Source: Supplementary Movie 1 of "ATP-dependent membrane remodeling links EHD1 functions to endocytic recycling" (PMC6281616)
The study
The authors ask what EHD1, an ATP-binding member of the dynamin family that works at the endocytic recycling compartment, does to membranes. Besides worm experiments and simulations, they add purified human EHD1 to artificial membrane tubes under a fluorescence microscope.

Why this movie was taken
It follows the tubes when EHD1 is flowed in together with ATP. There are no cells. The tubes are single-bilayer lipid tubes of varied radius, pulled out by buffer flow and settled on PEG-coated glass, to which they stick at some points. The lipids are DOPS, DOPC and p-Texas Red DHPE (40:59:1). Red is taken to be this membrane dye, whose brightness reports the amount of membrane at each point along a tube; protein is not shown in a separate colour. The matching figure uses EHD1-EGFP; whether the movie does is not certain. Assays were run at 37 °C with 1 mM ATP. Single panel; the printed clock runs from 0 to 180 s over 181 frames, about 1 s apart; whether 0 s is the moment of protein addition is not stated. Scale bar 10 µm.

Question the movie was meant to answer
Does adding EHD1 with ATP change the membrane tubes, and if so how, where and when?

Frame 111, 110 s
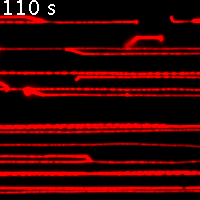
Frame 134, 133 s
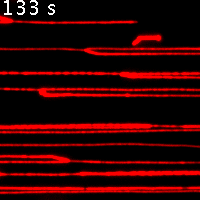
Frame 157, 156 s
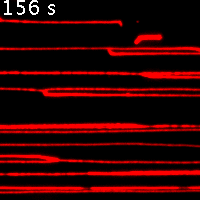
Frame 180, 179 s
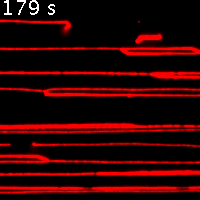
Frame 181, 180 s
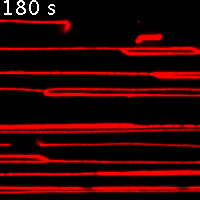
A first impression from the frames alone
A doubly cut tube shortens several-fold and thickens, which a sealed water-filled tube should not be able to do so quickly. The fragment spans about 25 µm at 97 s, about 18 µm at 102 s, 7-8 µm at 108 s, and about 4 µm plus a bent leg from about 118 s to the end, thickening throughout. If membrane area is kept, radius scales as 1/length and enclosed volume also rises as 1/length, so the lumen would have to gain about as many fold as the length falls within roughly 20 s. Lipid bilayers pass water slowly and hold salt back, so a sealed tube should stall early. Either the cut ends stay open or leaky for seconds, the bilayer leaks, or the extra membrane is folded, doubled or shed. The notes describe closed-looking tips and list enclosed volume only as a possible late brake. This bears on whether EHD1-linked cutting is clean fission or rupture. The lengths are eye estimates.

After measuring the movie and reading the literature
Twice-cut membrane tube shrinks as if leaky
One lipid tube cut at both ends in the presence of EHD1 shortened about threefold in 7 seconds and five- to sixfold in 80 seconds, more than a simple tube sealed around salt water should allow, so either its contents exchanged with the bath or it folded up; its contents were not watched.

No lumen dye was used and only one fragment can be followed, so what follows on leakage is inference from 1 of 1 event.

EHD1 with ATP cuts thin lipid tubes, and the paper infers that the cut is non-leaky because it passes through a hemifused state. In this movie the faint tube is cut off its right end at frames 94-95 and again on the left at frame 98, leaving a piece about 26 µm long with both ends in view.

The piece shrinks to 18.5 µm at 102 s, 8.6 µm at 104 s and 7.4 µm at 108 s, then creeps to about 4.6 µm of contour by 180 s. Membrane gathers first at the ends while the middle brightens: 355, 472, 680 and 950 units per column at 97, 102, 104 and 108 s. Total membrane is within 2% at 102 s, when 29% of the length has gone, apart from an 8% dip at a focus step. Later sums fall, but the display is saturated and they are lower bounds.

A single cylinder that keeps its membrane must gain volume as it shortens. The first reader blamed slow water; at textbook permeability water could enter in seconds. Salt is the barrier. Sealed around 150 mM KCl, a 12-25 nm tube should stall after shortening 1.01-1.11-fold, an 8 nm tube at 1.16-1.27. The piece reaches 1.40 at 102 s and 3 at 104 s. Only extreme values (6-8 nm, very stiff) would permit the first number, and none tried permits the second.

The main rival is folding. Cut ends here zip along neighbours, and the tips look lumpy. I tested this: zipped edges elsewhere in the movie give brightness steps of 0.17-0.30 per pixel in 13 of 15 readings, whereas the bar shows 0.04-0.13, like an intact tube. That argues against a fold running through the bar, not against folded legs or tight bundles.

One picture counts against a general claim. In Supplementary Figure 6B, with the slow T94A mutant, thin doubly cut pieces persist at 30 minutes without obvious thickening. Pinning could explain this, but it may also mean that those ends sealed. None of the 3 other movies opened has a comparable piece.

I put exchange with the bath at about 55% and sealed folding at 33%. The paper's dye evidence follows lipid, not contents, and reviewer 2's remark on volume concerned reservoir-linked tubes. Bare-tube theory predicts sealed ends; pore-driven scission under BAR scaffolds is a precedent for leak.

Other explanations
1. Sealed fragment folds, coils or zips at constant volume: about 33%. For: cut ends zip along neighbours in this movie, tips are lumpy and kinked at frames 104-107, late width exceeds a blurred thin cylinder, strands under 0.35 µm are unresolved. Against: no travelling step inside the bar, straight rod at the end. The step test covers the bar (x 136-154) only; the legs could be folded.
2. Ends seal at once but ions leak through EHD1-bound bilayer or transient pores: included in the best 55%, not separable.
3. Membrane shed or out of plane as the sole cause: about 5%. Total unchanged through 102 s; later the lower bound allows at most about 20-30% loss. Out-of-focus legs hide some length at 103 s.
4. Lumen saltier than bath: about 5%. Same 150 mM KCl buffer in Methods; no evidence of mismatch.
5. Sealed, very thin (6-8 nm) stiff tube: explains only the first 29%, about 1% for the whole.
6. Drift, focus or display artefact: under 1%; neighbour tubes stable.

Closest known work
Nearest: PMC6281616 (opened, source): same movie, area conservation, cut ends; it infers non-leaky fission. New here: the length and membrane budget of one doubly cut piece, and that it conflicts with a sealed single cylinder.
PMC11617631 (opened, passages): single-bilayer nanotube fission by theory and experiment; hemifusion, then capped tubes recede; pores costly unless stabilised. Predicts sealed ends; no isolated fragment in the passages read.
PMC5576516 (opened, passages): scission by pore/lysis on BAR-scaffolded pulled tubes, a precedent for leaky scission; tubes reservoir-attached.
PMC9303997 (opened, passages): ESCRT-III scission through micropores; same difference.
PMC6286342 (opened, word search): Drp1 cuts similar tubes; no match for retraction or leakage.
PMC5903860 (abstract opening only): vesiculation without leakage depends on lipid chains.

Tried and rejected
Against the reading: thin doubly cut T94A pieces at 30 min without several-fold shortening (different protein, one still, cut times and pinning unknown); kinked, lumpy tips; late width larger than a blurred thin cylinder; sealed limit up to 1.7 for 6 nm, 40 kT tubes; 8% dip in the membrane total at frame 102 with the focus step.
Rejected measures: late summed signal as loss (41-70% of pixels saturated); fixed-blur Gaussian fits (poor); final width as radius; bar slope at frame 181, 0.33, because the window then includes the bar's end; thresholded outline at frames 111-122, merged with the tube below (replaced).
Unusable comparisons: the singly cut row-117 tube also retracts and brightens but leaves the frame; the second tube's right stub touches a bright knot.
Searches 20-23, 29-31, 37, 38 found no report of a doubly cut tube's volume.

